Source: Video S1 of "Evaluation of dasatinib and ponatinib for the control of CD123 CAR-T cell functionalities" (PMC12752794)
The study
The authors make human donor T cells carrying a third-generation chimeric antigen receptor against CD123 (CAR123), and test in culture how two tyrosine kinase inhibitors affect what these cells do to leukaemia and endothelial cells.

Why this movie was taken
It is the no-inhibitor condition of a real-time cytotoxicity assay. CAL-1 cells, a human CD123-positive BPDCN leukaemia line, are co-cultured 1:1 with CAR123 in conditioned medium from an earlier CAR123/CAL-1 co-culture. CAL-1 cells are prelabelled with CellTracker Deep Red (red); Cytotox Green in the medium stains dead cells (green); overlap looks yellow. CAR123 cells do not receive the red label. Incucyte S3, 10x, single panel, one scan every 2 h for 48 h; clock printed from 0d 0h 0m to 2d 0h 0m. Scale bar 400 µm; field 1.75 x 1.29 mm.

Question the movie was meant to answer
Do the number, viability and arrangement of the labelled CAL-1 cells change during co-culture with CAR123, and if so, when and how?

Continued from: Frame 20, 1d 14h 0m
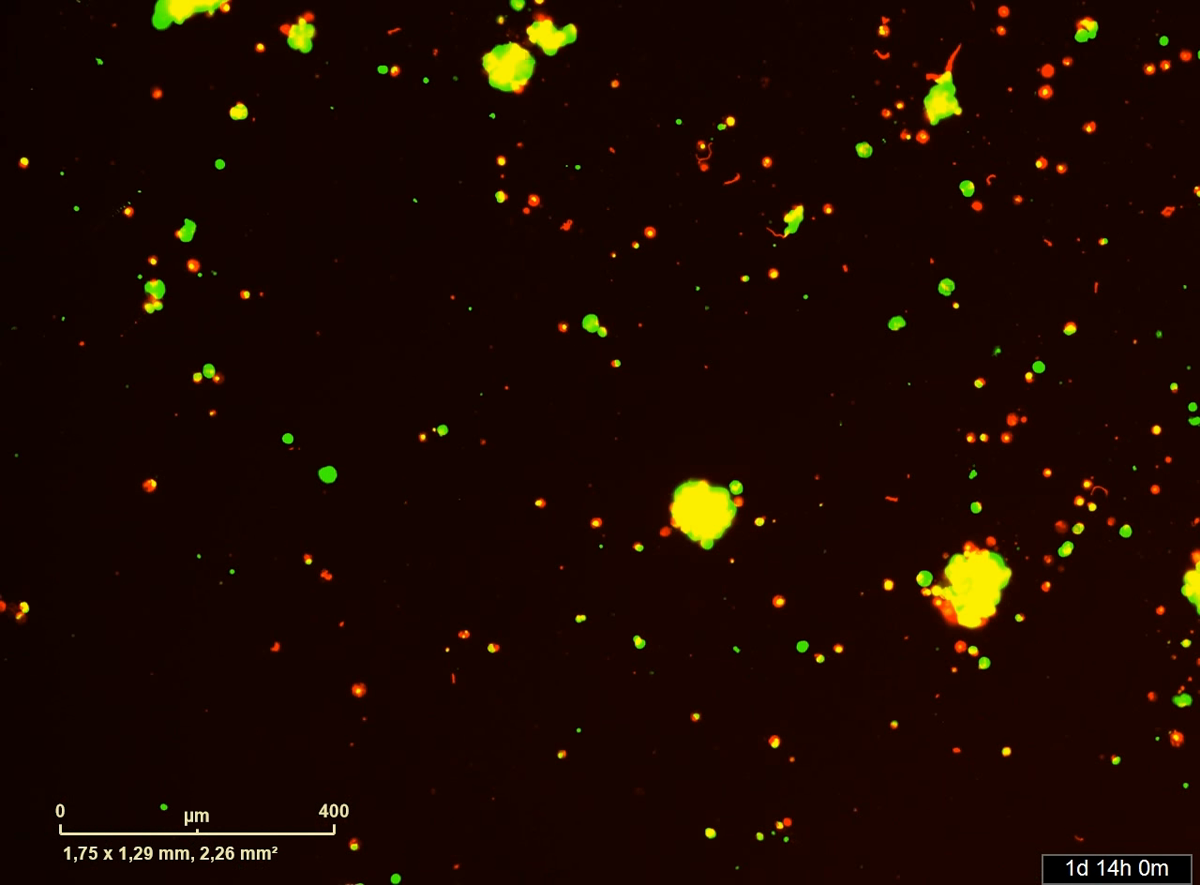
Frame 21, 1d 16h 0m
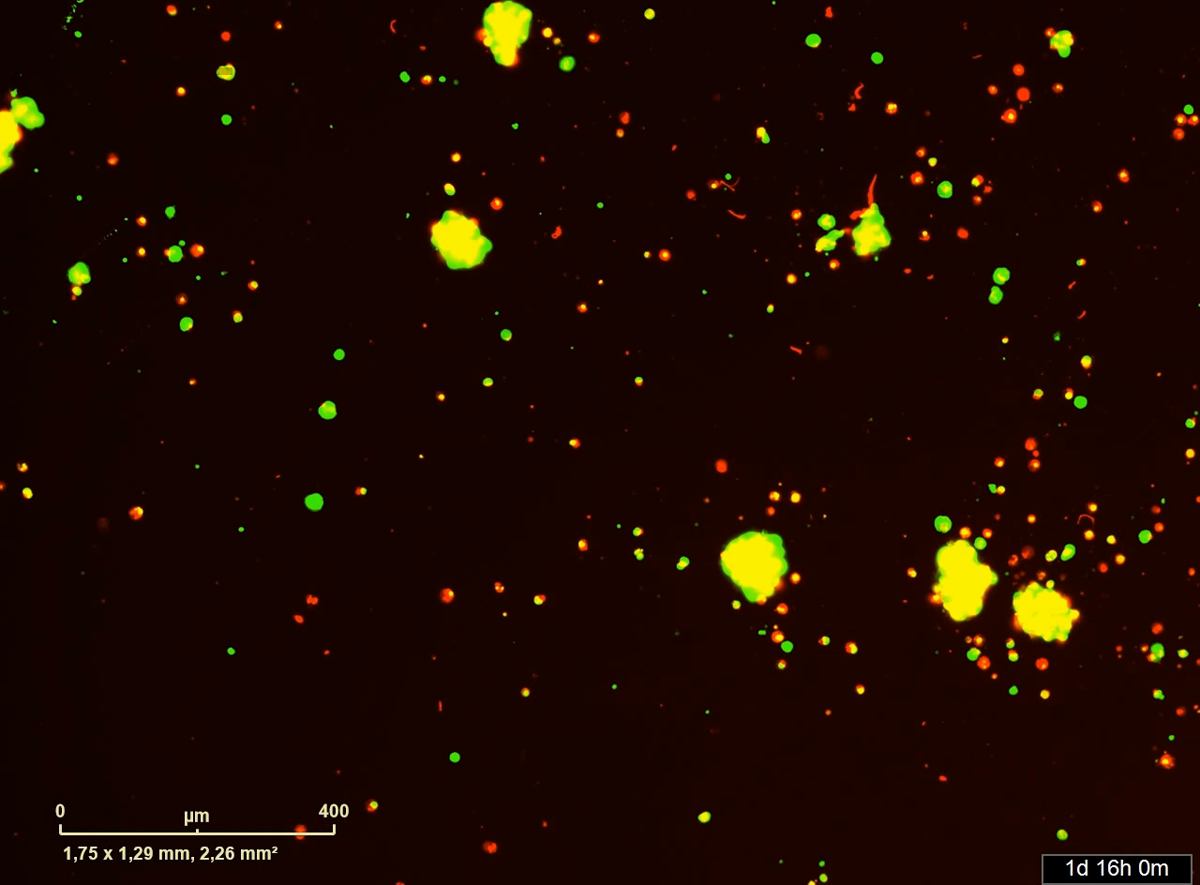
CAL-1 aggregates are still being carried about the well, with little sign of a new wave of killing. The whole field, including a fixed mark on the well floor, jumps about 40 µm in this interval, so only motion beyond that counts. On that measure, several small dead bodies and labelled cells at the left have not moved. The central dead-centred mass has travelled about 100 µm toward the denser side, and an irregular dead aggregate in the upper half about 190 µm the other way, with its thin tail still attached. Several singles in the lower middle with Cytotox-stained cores appear to have moved about 130 to 140 µm. Dead cells cannot crawl, so this favours passive flow that varies across the well, perhaps stirred when the plate was moved, though unlabelled CAR123 cells could still contribute.

A second large mass now lies beside the dense one, most likely carried in from the field edge, where one has disappeared. The two masses near the top are no longer paired: either they separated, or they fused while another drifted in, so their approach at 38 h did not prove adhesion.

The dense mass has lost much of its dye-excluding rim, through death, stacking or detachment. Many remaining singles have Cytotox-stained cores, but a few still exclude the dye at 40 h, so clearance remains incomplete.

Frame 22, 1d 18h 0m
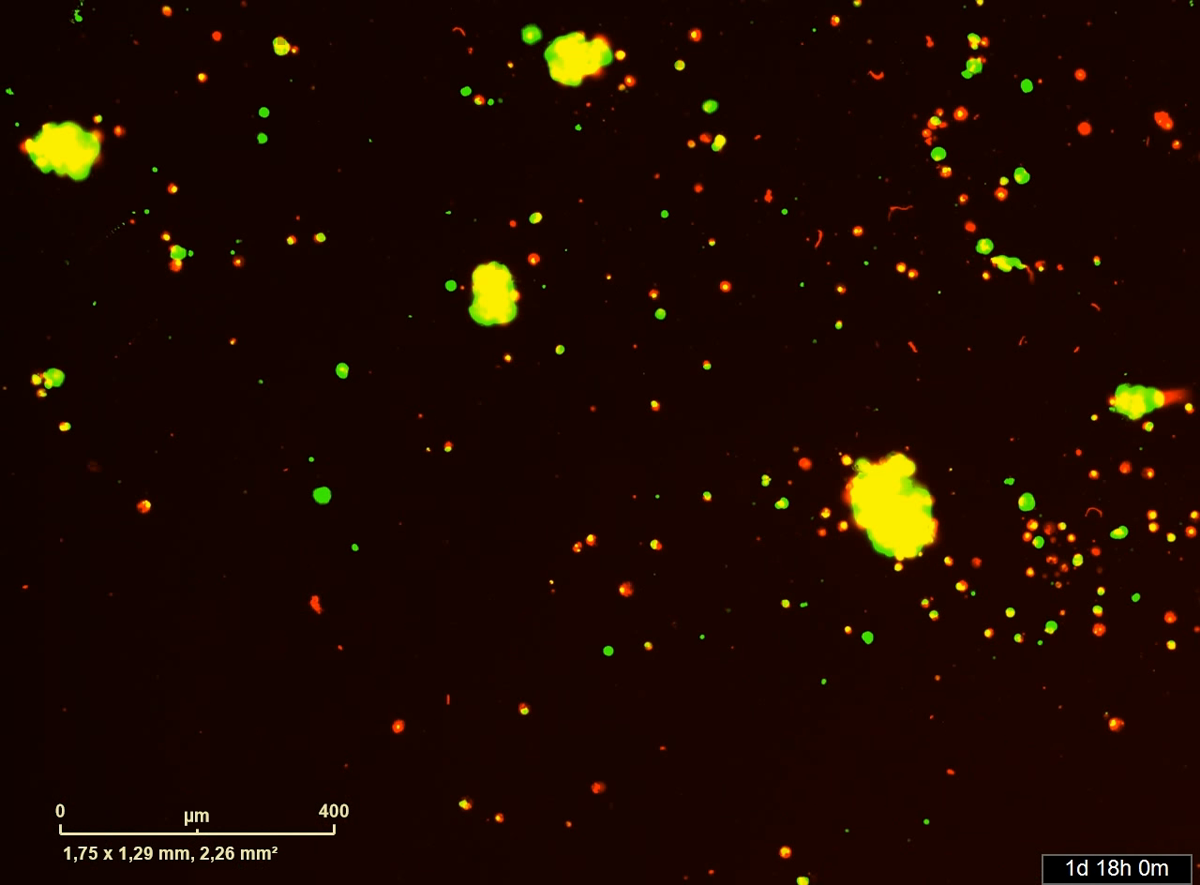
CAL-1 aggregates are probably undergoing another large merger. The central mass, the dense mass and its neighbour have left their former sites, and a lobed, mostly double-positive body about 130 by 155 µm lies between those sites. It looks smaller than the three combined, so they may have packed or stacked in depth, or one may have gone elsewhere.

Flow explains part of the movement: large masses near the top and many small bodies, living and dead, shift toward the denser side, while cells at the lower left barely move. If the dense pair did contribute, however, it travelled the opposite way, past a curved labelled body that hardly moved. Swirling local flow could do this, and so could pulling by unlabelled CAR123 cells; sticky released DNA or surface adhesion may hold the result together.

Clear new killing remains hard to identify. Many remaining singles have Cytotox-stained cores, but a few, including one near the merged mass, still exclude the dye at 42 h.

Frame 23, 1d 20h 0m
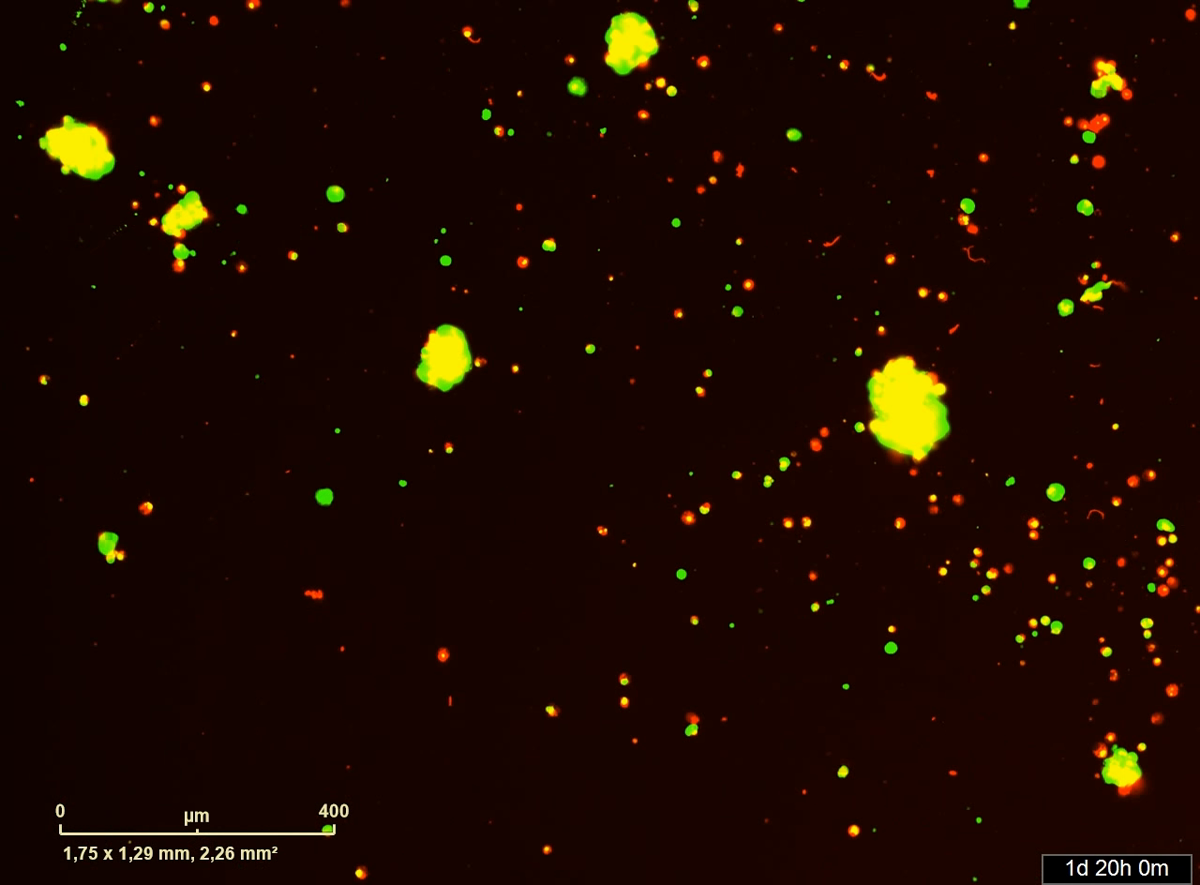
The large merged CAL-1 aggregate has become a cohesive body. It moves about 145 µm as a unit, at roughly 115 by 150 µm, and still has intact cells on its rim, so its parts have not simply drifted apart since 42 h.

Many upper-half bodies, living and dead, shift about 35 to 150 µm, mostly toward the denser side, whereas the lower left and a curved labelled body beside the aggregate hardly move. The aggregate itself travels toward the top of the well, and the mid-left mass moves away from the denser side. Swirling flow acting on rounded, loosely attached clumps could do this, as could pulling by unlabelled CAR123 cells.

The tailed aggregate has gone and three smaller dead-rich clumps appear elsewhere. Small dead groups that lay about 190 µm from one of them could have assembled it, so relocation or entry from outside explains these clumps better than sudden local killing. Clear new death among singles remains hard to identify, and some singles and a small group near the top still exclude Cytotox Green at 44 h.

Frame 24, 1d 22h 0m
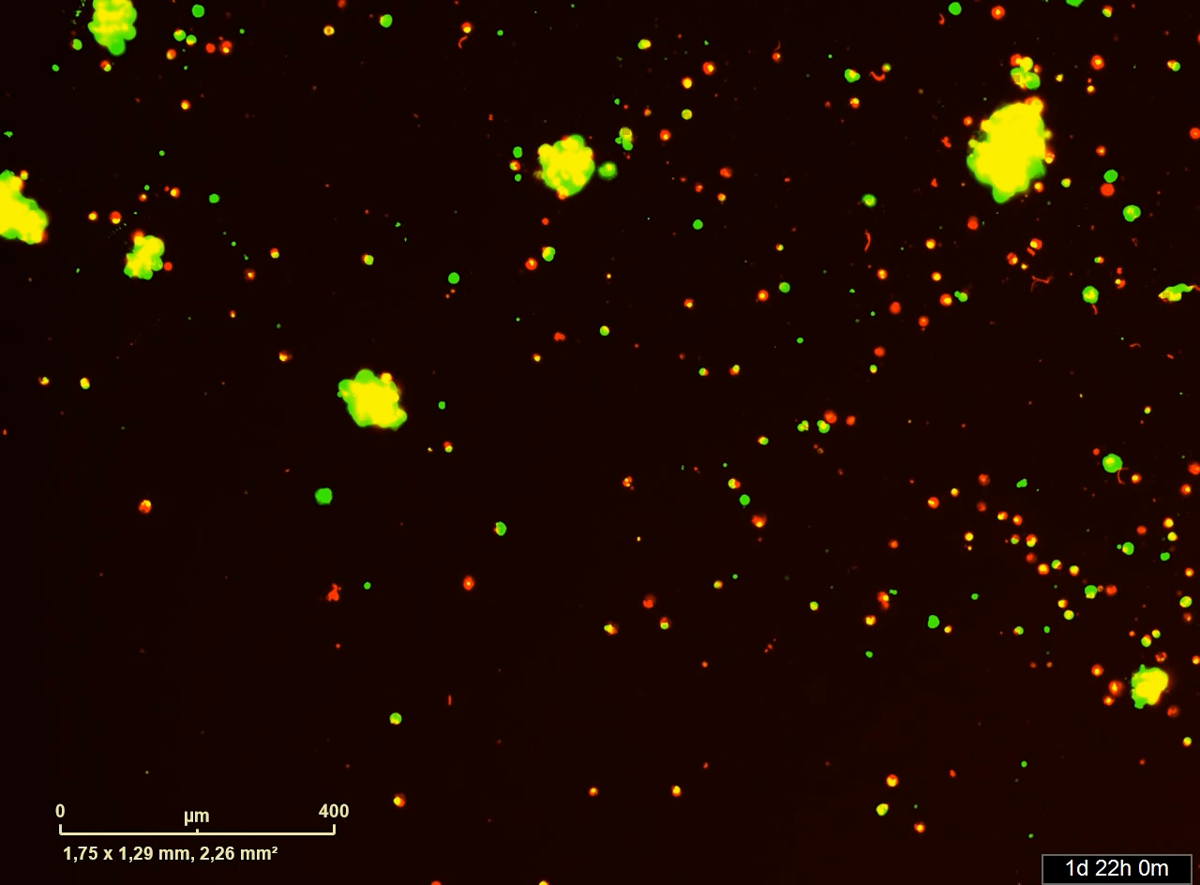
The large merged CAL-1 aggregate stays cohesive even as it travels farther. If the mass now near the top of the denser side is the same body, it has kept its roughly 115 by 150 µm size while moving about 400 µm. The average, over 3 µm per minute, would be fast for T cells hauling such a mass, so flow or rolling now looks more likely than pulling by unseen CAR123 cells alone.

Singles on the denser side, living and dead, mostly shift up to about 100 µm toward the edge, whereas four dead-rich masses in the sparser half move the other way. Opposed currents at different depths could probably do this; several singles at lower left stay put, perhaps lightly attached.

The intact group near the top has gone, collected or dispersed, and a few dye-excluding singles lie along the aggregate's path, perhaps shed or carried in. Clear new death remains scarce, and scattered CAL-1 cells still exclude Cytotox Green at 46 h.

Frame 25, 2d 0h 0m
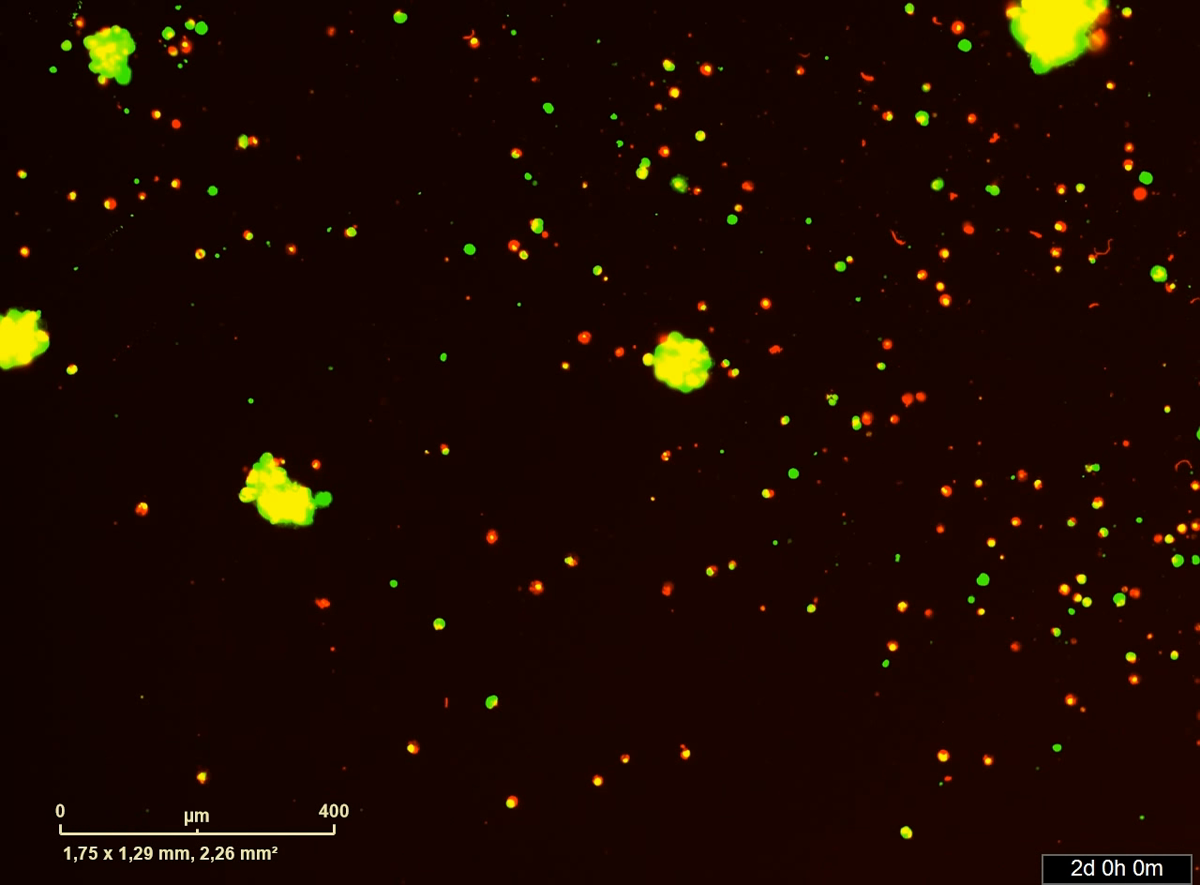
CAL-1 aggregates are still merging and travelling at this last scan, with no clear new wave of killing. In the sparser half, a dead-rich mass has probably moved about 190 µm and become a two-lobed body. A smaller clump has disappeared and may form its extra lobe, though it would have had to travel about 360 µm. A Cytotox-only body that scarcely moved now touches this mass, so the mass came to it; a labelled single nearby also stayed put.

The largest aggregate is probably leaving across the top edge, and the small dead-rich one at lower right has gone. Losses from this field therefore do not equal killing. Flow or rolling still fits better than unseen CAR123 cells alone.

Over 48 h, scattered intact CAL-1 cells gave way to a few dead-rich aggregates and singles mostly with Cytotox-stained cores. This is consistent with strong CAR123 killing, although a few singles still exclude the dye and no CAL-1-only control is shown.

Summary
CAR123 cells should recognise CD123 on CAL-1 cells, signal through Lck and CD3ζ, and kill with perforin and granzymes. The T cells are unlabelled, so only the fate of their targets is visible. At 0 h, about 225 round CAL-1 singles or small pairs were intact and scattered. From 4 to 12 h, CAL-1 cells died asynchronously, often shrinking around a compact Cytotox-stained core, which suggests apoptosis followed by membrane failure. Intact cells began clustering by 8–12 h, and one clump turned largely dead at 14 h, probably partly by collecting a cell that was already dead.

By 18–22 h, small groups had become compact, dead-rich aggregates. From about 24 h, few deaths could be followed singly, yet round intact singles still fell from about 35 to 13 by 36 h, through death, collection or both, and then held near 12. Meanwhile aggregates merged, rounded up and travelled, reaching roughly 130 by 155 µm at 42 h. Released DNA and cell adhesion probably hold them together; late movement, which includes dead cells, fits flow or rolling better than T-cell pulling alone. At 48 h, a few large aggregates remained among singles mostly with Cytotox-stained cores.

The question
Yes: all three change. CAL-1 cells lose viability from about 4 h, mainly during the first day: round intact singles number about 225, 160, 95, 40 and 35 at 0, 6, 12, 18 and 24 h. Their arrangement shifts from scattered cells and small groups to small clumps by 12 h, then dead-rich aggregates by 20–22 h that grow and merge through 48 h (20, 30, 38 and 48 h frames). Aggregation and traffic across the field edge make absolute loss uncertain.

The movie answers the descriptive question clearly. It shows only partly that CAR123 is the cause, because T cells are invisible and no CAL-1-only control is shown. In the study's other CAL-1 movie, 87 of 202 such singles remain at 24 h and large aggregates come later. That is expected if it is the 50 nM dasatinib culture and this one is inhibitor-free, though one field of each cannot settle the labels.

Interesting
1. Aggregates collect dead cells while intact cells often remain on their rims. Released DNA or activated T cells could be the glue. Aggregation is certain; the mechanism is a guess. The whole field, in both CAL-1 movies, jumps about 40–45 µm at 12–14 h and 38–40 h, so plate movement may have stirred the late transport. DNase, LFA-1 blockade and labelled CAR123 cells would separate these possibilities, and scans every few minutes would distinguish crawling from flow.

2. About a dozen round singles exclude Cytotox Green at 48 h, and some cells stayed intact for hours beside dead-rich masses. They could be unengaged, CD123-low or resistant, or the T cells could be exhausted. Survival is fairly certain, its cause unknown. Sorting survivors for CD123 staining and rechallenging them with fresh CAR123 would test this.

3. Some small Cytotox-stained cells swelled to about 25 µm, and Cytotox-only bodies persisted. Swelling suggests DNA decondensing after lysis (moderately sure); label-free bodies could be dead CAR123 cells or CAL-1 cells that lost Deep Red. A separate T-cell label, with caspase-3 and gasdermin reporters, would distinguish origin and death mode.

